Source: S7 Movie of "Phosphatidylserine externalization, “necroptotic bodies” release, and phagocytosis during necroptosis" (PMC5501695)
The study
The authors trigger apoptosis or necroptosis (a caspase-independent form of cell death that requires the protein MLKL) in cultured cells, and follow phosphatidylserine on the cell surface and the permeability of the membranes.

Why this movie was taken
It is one of a set following HaCaT human keratinocytes live, alongside untreated, TS-treated and inhibitor-treated wells. Here the cells received TSZ (TNFα + SMAC mimetic + the pan-caspase inhibitor zVAD), the treatment used to induce necroptosis. Annexin V-FITC (green), which binds phosphatidylserine, and propidium iodide (PI; red), a cell-impermeant dye that fluoresces on binding DNA or RNA, were in the medium. The colours are overlaid on a transmitted-light image; the colour assignment is inferred from the dyes. Single panel, 16 frames, IncuCyteZOOM, cells plated at 30,000 per well of a 96-well plate. Images were taken every 30–45 min; no clock or scale bar is visible in the frames supplied, and the exact start time is not stated.

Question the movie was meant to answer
Do TSZ-treated cells become labelled by annexin V and by PI, when and where in the cells does each signal appear, and how do the two relate in time in single cells?

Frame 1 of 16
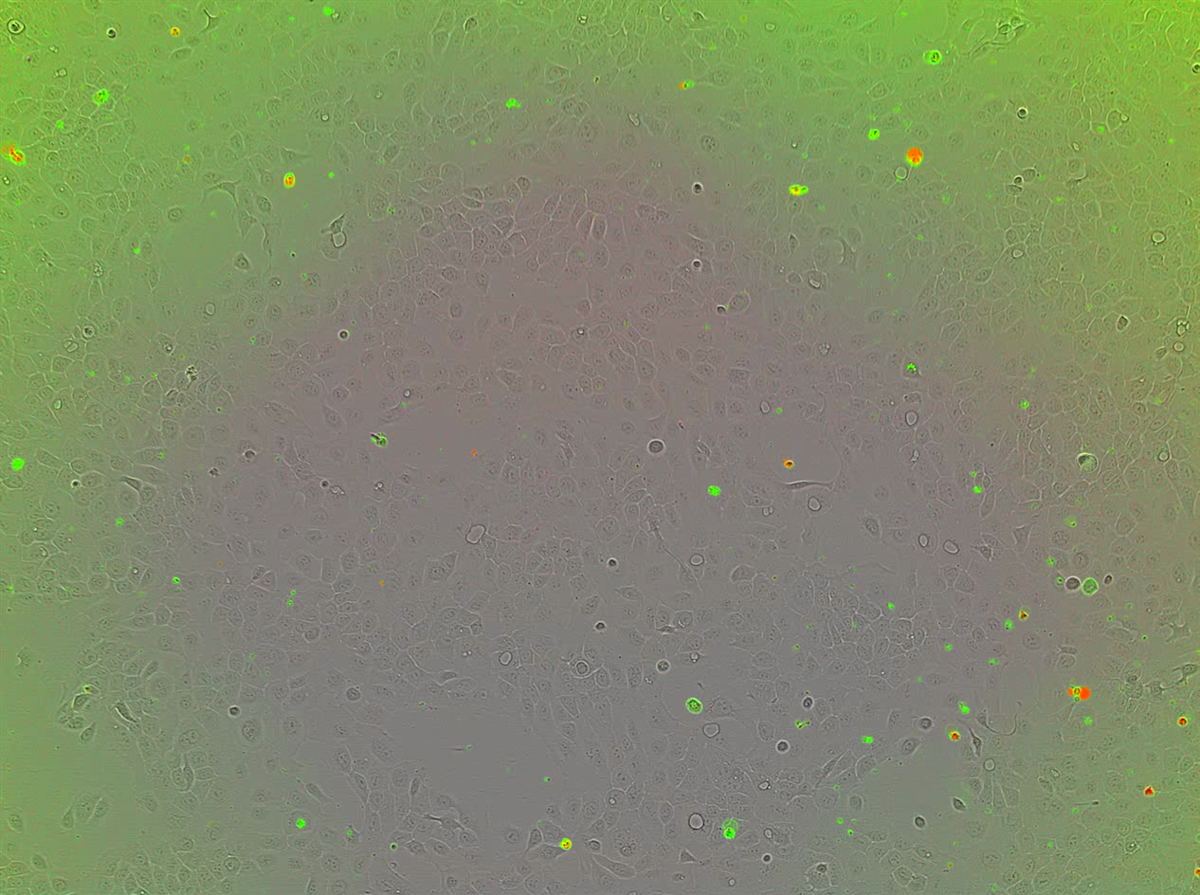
These HaCaT keratinocytes still form a largely living epithelial sheet: most are flat and polygonal, pressed against their neighbours, with nuclei and nucleoli visible and neither annexin V nor PI on them. In a healthy cell, flippases keep phosphatidylserine on the inner leaflet, out of annexin V's reach, and the intact plasma membrane keeps PI from nucleic acids.

TSZ should remove the brakes on necroptosis. From other work, TNFα engages its receptor, the SMAC mimetic depletes cIAPs so that RIPK1 can build a death complex, and zVAD blocks the caspase-8 that would otherwise cleave RIPK1 and RIPK3. RIPK3 then phosphorylates MLKL, which oligomerises and attacks membranes. The test is order: annexin V before PI would mean phosphatidylserine reaches the surface while the membrane still excludes PI, whereas simultaneous labelling could also mean annexin V entering through a ruptured membrane.

Few cells are labelled now. Scattered small annexin V-positive bodies and some rounded cells, a minority also PI-positive, are probably cells and fragments lost during culture or early responders; one frame cannot separate these. Some rounded cells carry no label, so rounding alone does not show death. The broad annexin-channel haze toward the field edges is uneven background, not phosphatidylserine exposure by the sheet.

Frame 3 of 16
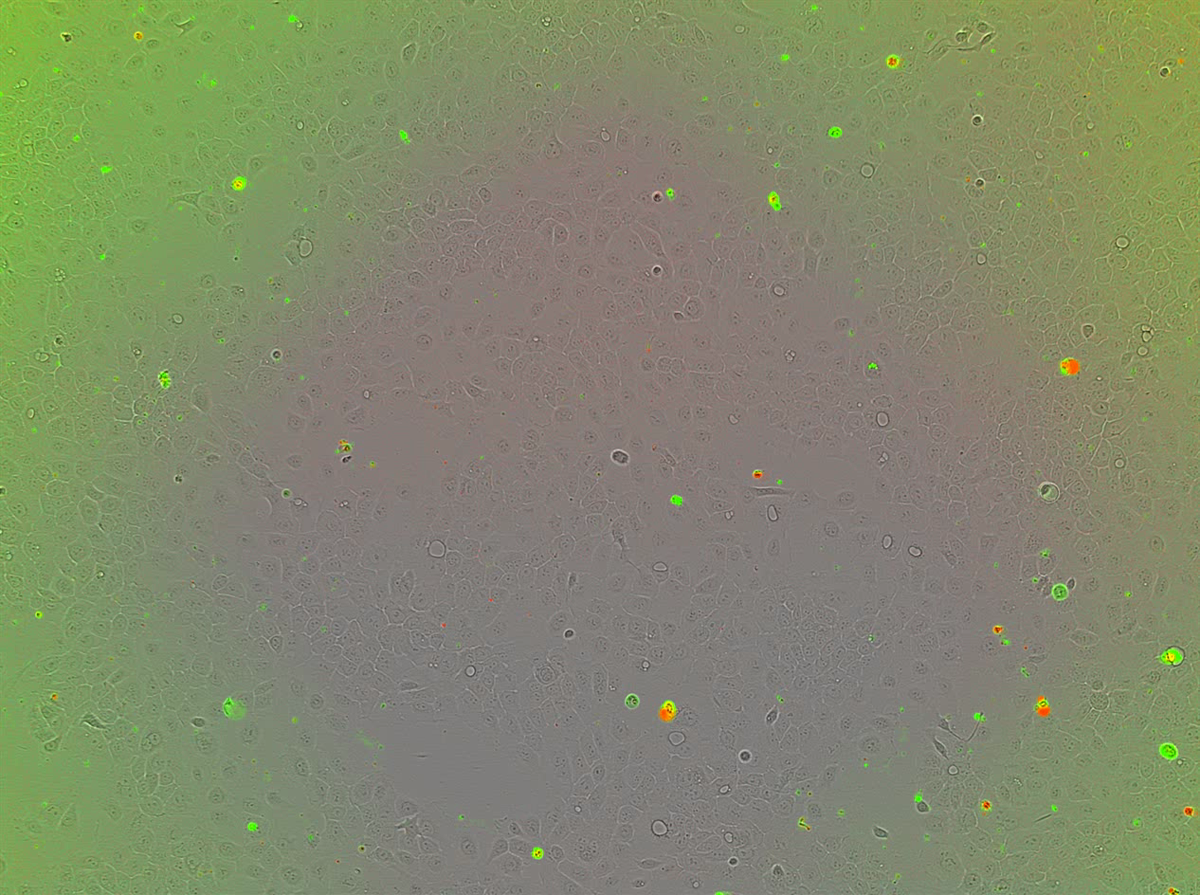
The keratinocyte sheet has not yet begun visible necroptosis. Over two imaging intervals, roughly 60–90 min, nearly all the flat cells keep their borders, nuclei and nucleoli and still exclude both annexin V and PI. If TSZ signalling has started, it is probably still upstream, in RIPK1–RIPK3 assembly or MLKL activation, before the plasma membrane changes detectably.

The labelled population has mostly been reshuffled. Several bright round cells, including large PI-positive ones, vanish from one place and appear over unlabelled neighbours elsewhere, more than the small shift of the whole field explains. They are therefore probably loose dead cells, which supports the earlier reading. A double-positive body now sits beside a rounded annexin V-positive cell in the lower centre, but drift prevents calling this PI entry into a tracked cell. Small bodies that stay in place remain annexin V-positive without obvious PI; they may be fragments lacking nucleic acid, so they do not establish the order in whole cells.

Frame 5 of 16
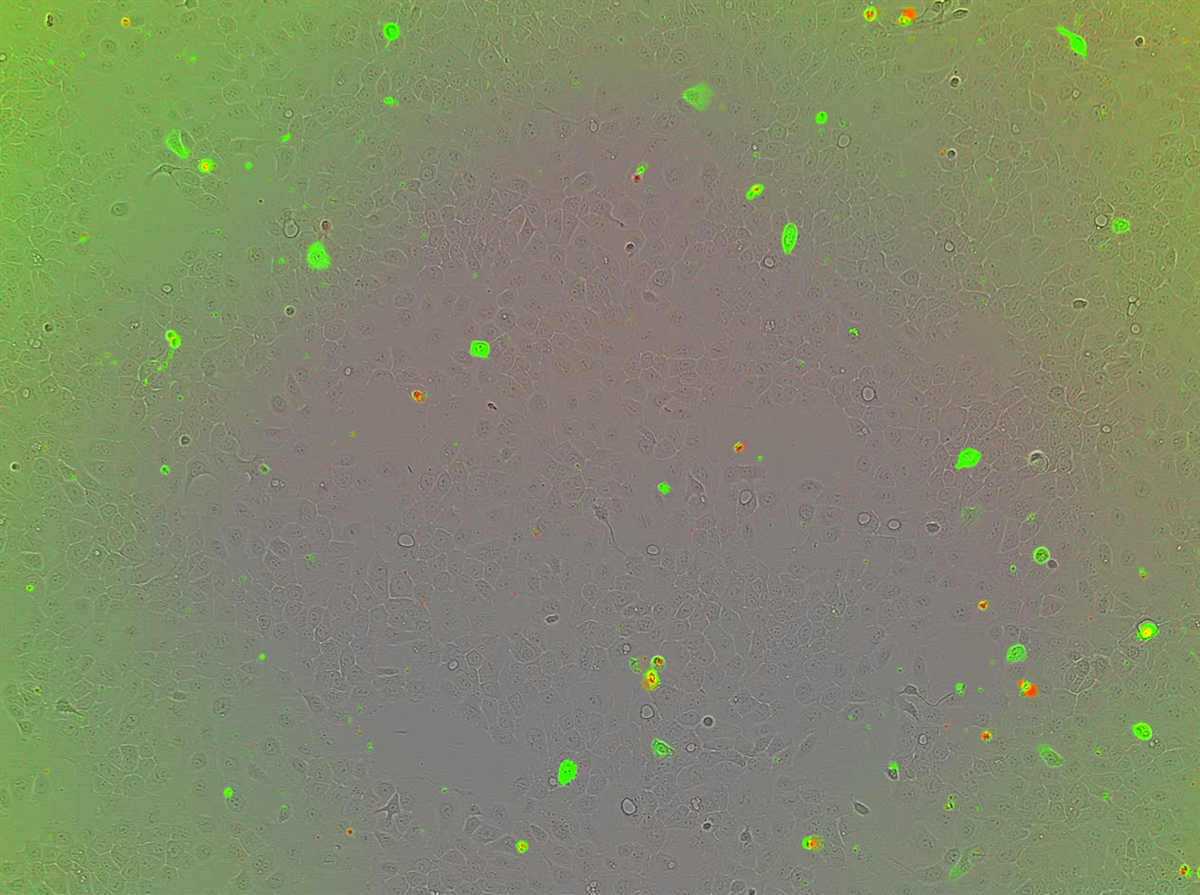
Necroptosis now appears to be reaching cells within the sheet, and its first visible sign is annexin V without PI. About a dozen flat or partly retracted keratinocytes that were unlabelled two intervals ago now bind annexin V over much of their footprint, while their immediate neighbours stay clear, so onset is asynchronous. Exposure need not mean commitment: in other work, blocking MLKL's move to the membrane still rescued necroptotic cells that already exposed phosphatidylserine (PMC6551822).

Three can be followed: a cell near the right side, one near the upper right corner and one low in the centre become annexin V-positive in one image, then brighten or grow more compact by the next, still without detectable PI. Phosphatidylserine exposure therefore precedes PI uptake by at least one interval (30–45 min) here. A rupture admitting the annexin V protein should also admit the much smaller PI, so these cells are probably exposing lipid on a still largely sealed membrane. With zVAD blocking caspase-activated scrambling, MLKL acting at the membrane is the likely cause, though this movie does not test it.

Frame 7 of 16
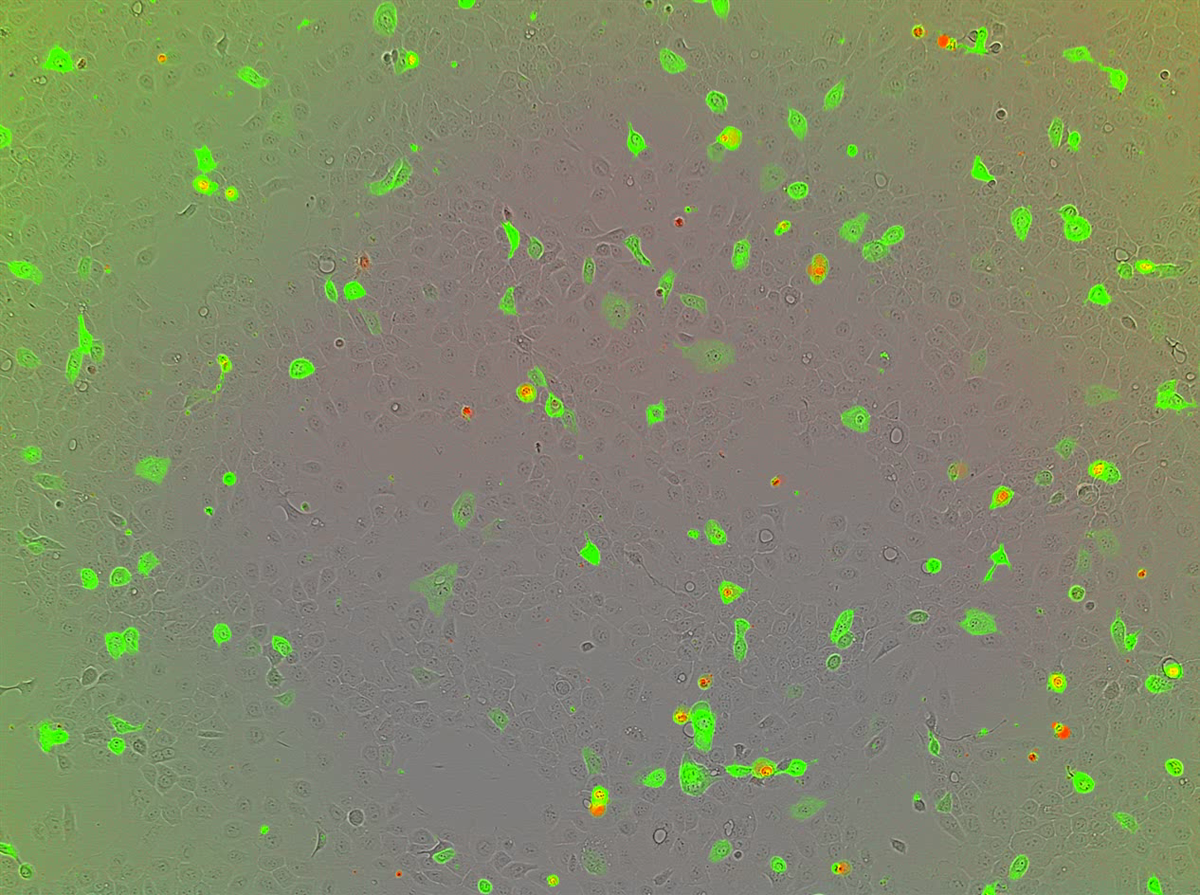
Necroptosis is now spreading asynchronously through the sheet, and the first responders are passing from lipid exposure to membrane failure. Annexin V-positive area has grown about fourfold in 60–90 min, positive cells are still mixed with unlabelled neighbours, and most show no detectable PI.

The full order can now be followed in single cells. The right-side cell noted earlier was annexin V-positive without PI; it gained a faint central PI signal by the next image and now has a clear PI-positive core. A rounded cell below it stayed annexin V-only for one more image before acquiring PI, and the middle cell of a trio in the lower right made the switch within one interval. In these cells PI is strongest at the nucleus. An oval cell in the upper right instead took up weak PI across its body one image ago and is now filled with it, so the dye probably binds cytoplasmic RNA as well as nuclear nucleic acid. Strong annexin V signal could hide weak PI, so the delays are approximate.

Two large annexin V-positive cells in the lower centre have raised a pale dome from one end, still without clear PI: probably a membrane balloon. On the right, a faint, flat cell has retracted into a bright body with arms, still PI-negative. The variable delay may reflect MLKL damage outpacing membrane repair, which ESCRT-III performs in other necroptotic cells (PMC9622947).

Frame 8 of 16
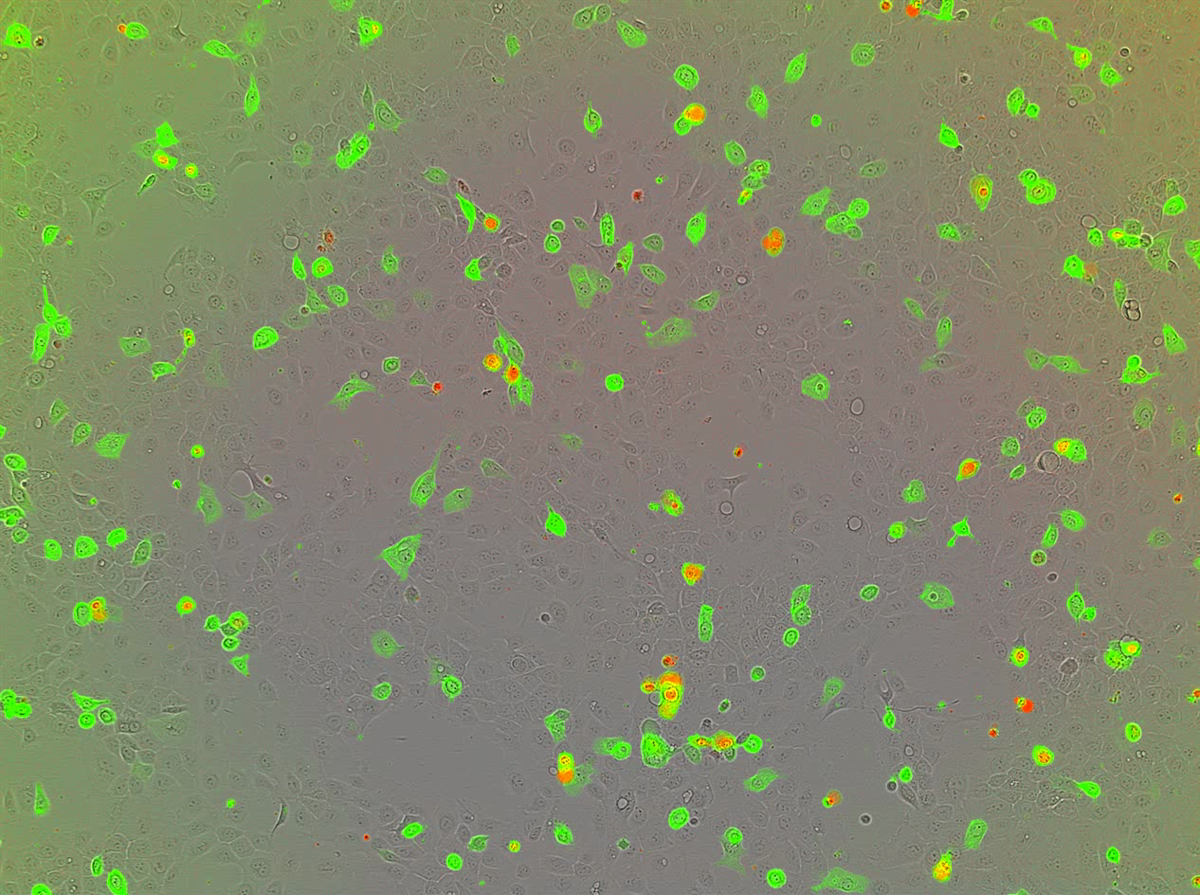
Necroptosis is recruiting more keratinocytes while early responders lose membrane integrity. Annexin V now labels visibly more cells, including flat cells with intact outlines, but only about a fifth of the separate annexin V-positive cells hold PI, so lipid exposure is running ahead of permeabilisation across the population.

Three annexin V-positive cells without clear PI one image ago now take it up: a large cell in the lower centre, the left member of the lower-right trio, and a cell above them with a small attached fragment. The trio's right member still excludes PI, as do two broad, flat annexin V-positive cells nearby, so phosphatidylserine exposure can outlast an interval before failure.

In the large cell, PI fills the nucleus and cell body and is very strong in the dome that the cell had already raised, PI-free, one image earlier. The dome is therefore probably a balloon of cytosol and its RNA, swollen out while the membrane still excluded dye and stained once that barrier failed. Its neighbour below carries a similar pale balloon that has not yet clearly filled. The large cell's switch within one interval suggests abrupt failure, although its intense annexin V signal may have masked weak earlier PI.

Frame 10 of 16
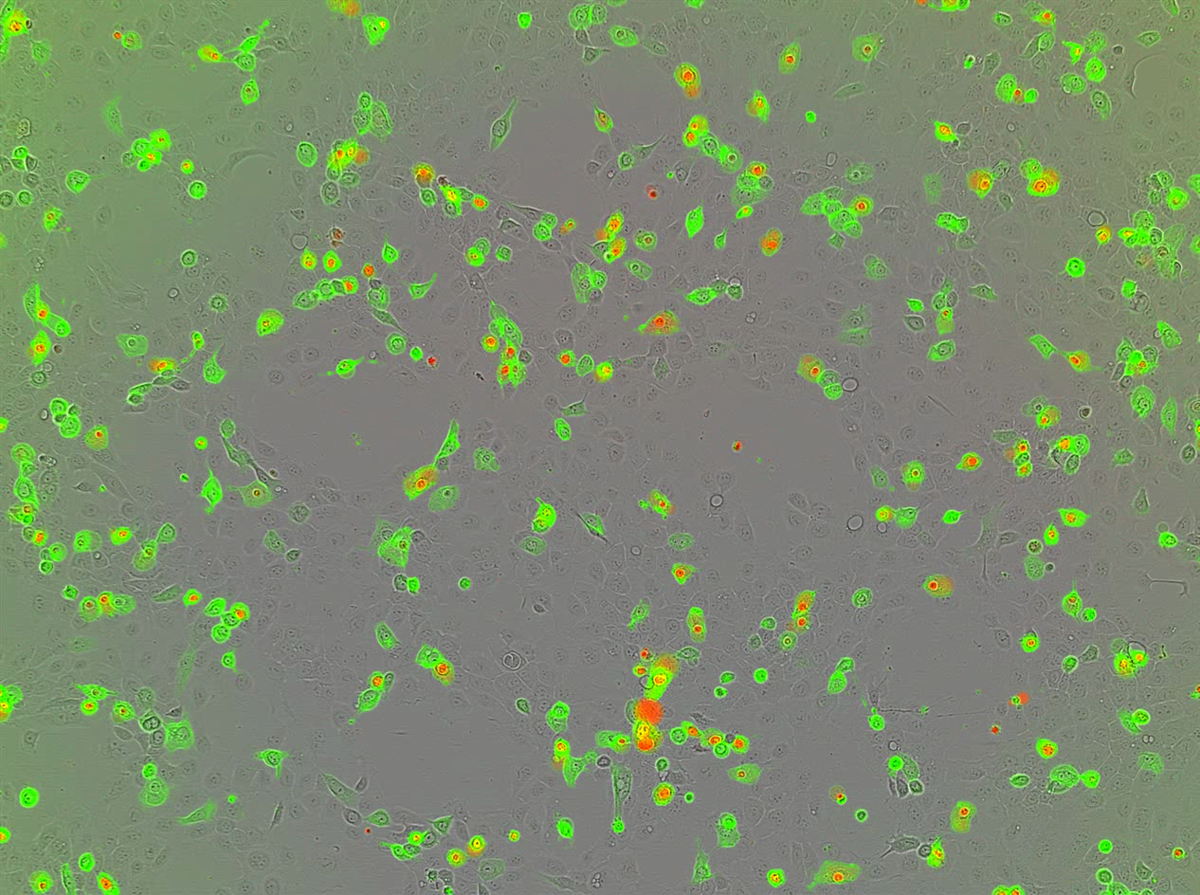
Membrane failure is now catching up with lipid exposure. Many more keratinocytes bind annexin V, and nearly half of the separate annexin V-positive cells now also hold PI, up from about a fifth two images ago. Flat unlabelled cells persist beside them, so entry into necroptosis remains asynchronous.

Two spread cells, one above the centre and an elongated, tailed one left of it, were annexin V-positive without clear PI. Each then filled with PI across its body within one interval, and by the next that diffuse signal had fallen by a third to a half while the nuclear signal barely dropped. PI probably binds cytoplasmic RNA that then leaks out or is degraded while nuclear nucleic acid stays; the PI background also fell in this image, so the size of the fade is approximate. Other cells first show only a small central spot, possibly a nucleolus.

The elongated cell's flat annexin V-positive neighbour still lacks clear PI, so the delay can exceed two intervals. In the lower-centre cluster, the pale balloon on the second large annexin V-positive cell took up faint PI one image ago and is now strongly PI-positive with little annexin V. It is attached to a cell that had exposed phosphatidylserine first, so it does not break the order. The first large cell's balloon is already fading.

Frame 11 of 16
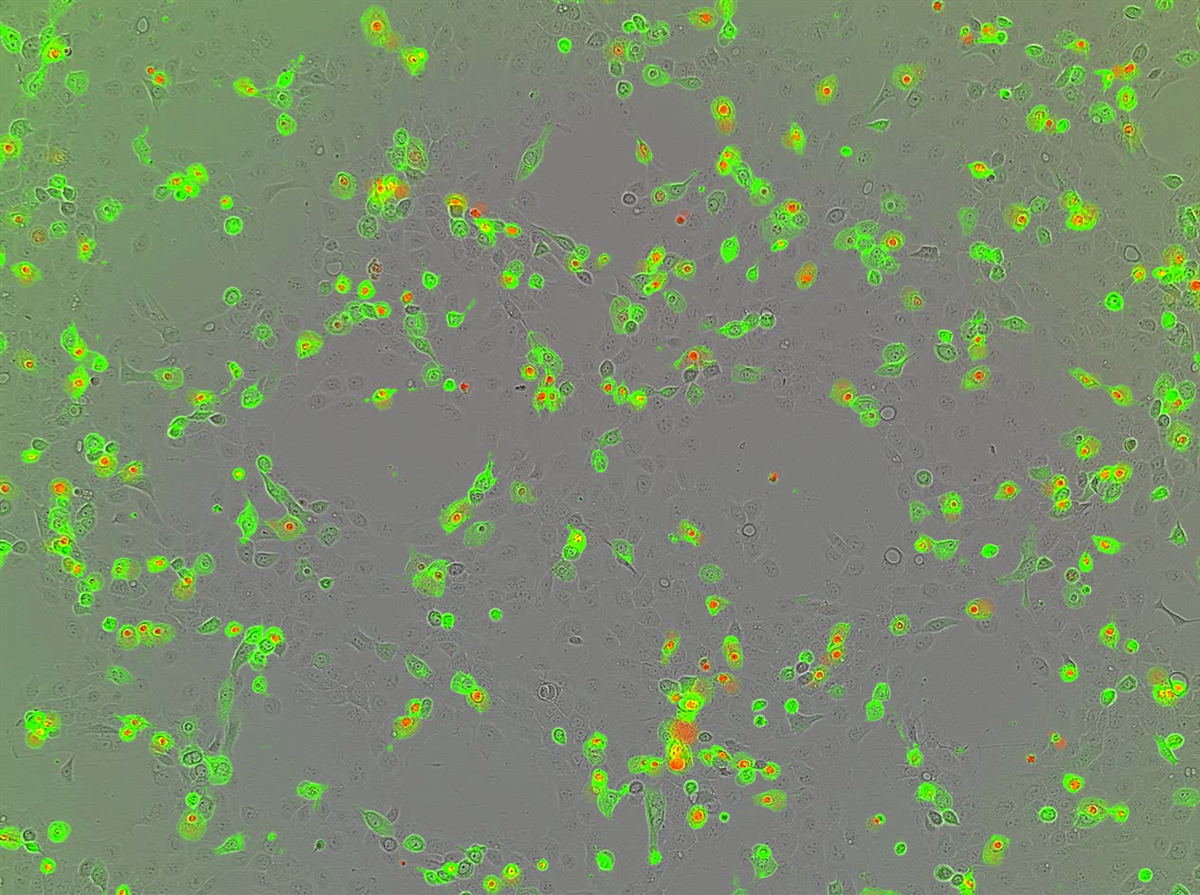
Membrane failure is spreading through the annexin V-positive keratinocytes faster than new cells are visibly joining them. Several that showed no clear PI one image ago now have PI at the nucleus: a retracted cell with two thin arms in the left half, the tailed cell low in the sheet, a spread cell above the lower-centre cluster, and the middle member of a row of three near the centre. This again places phosphatidylserine exposure before PI entry. The left-half cell had bulged out a rounded, weakly annexin V-positive swelling one image before, and PI now enters that as well. The armed cell followed earlier on the right has meanwhile rounded up and still excludes PI after five intervals.

One flat cell left of centre had only a small central PI spot and now has a strong core with weaker PI through its body and a side swelling, so such a spot can be an early stage, not just the remnant of a faded cytoplasm. Limited early dye entry reaching the nucleolus is a possible explanation. Elsewhere, the elongated cell's diffuse PI falls by about another third while its nuclear signal holds, as cytoplasmic RNA loss would predict.

Other flat annexin V-positive cells still exclude detectable PI, and unlabelled neighbours persist, so progression remains asynchronous.

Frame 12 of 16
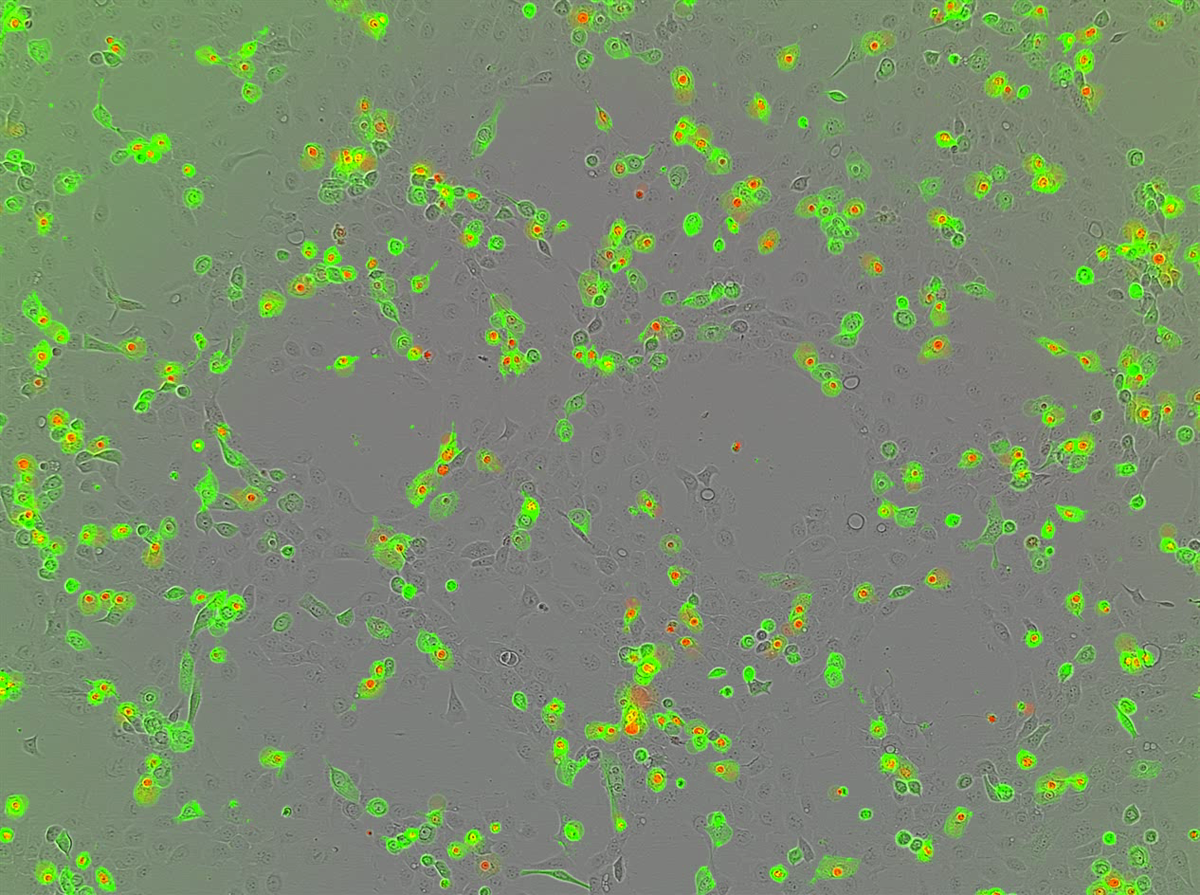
Individual keratinocytes are moving from phosphatidylserine exposure to membrane failure, while others are still entering the pathway. In the left half, a tapered cell, the rounded end cell of a chain and a small rounded cell were annexin V-positive without clear PI one interval ago; all now take up PI. This again supports lipid exposure before permeabilisation. A rounded cell touching the tapered one also became PI-positive, but its earlier annexin V signal was too weak or overlapped to establish the order.

Two flat cells progressed from small, weak PI spots to stronger nuclear cores with PI spreading outward, reinforcing the reading that such spots can be early entry. In the lower-centre cluster, the PI-filled balloon keeps fading while the nucleus of the cell below it stays strongly PI-positive, probably because cytosolic RNA escapes or is degraded once the barrier has failed.

Further down, two nearly unlabelled flat cells now bind annexin V weakly, one retracting, both without PI. A flat annexin V-positive cell beside the tapered cell still shows no clear PI, so the delay remains cell-specific. It perhaps reflects repair capacity or the MLKL dose at the membrane, which in other epithelial cells must pass a threshold before lysis (PMC7305196).

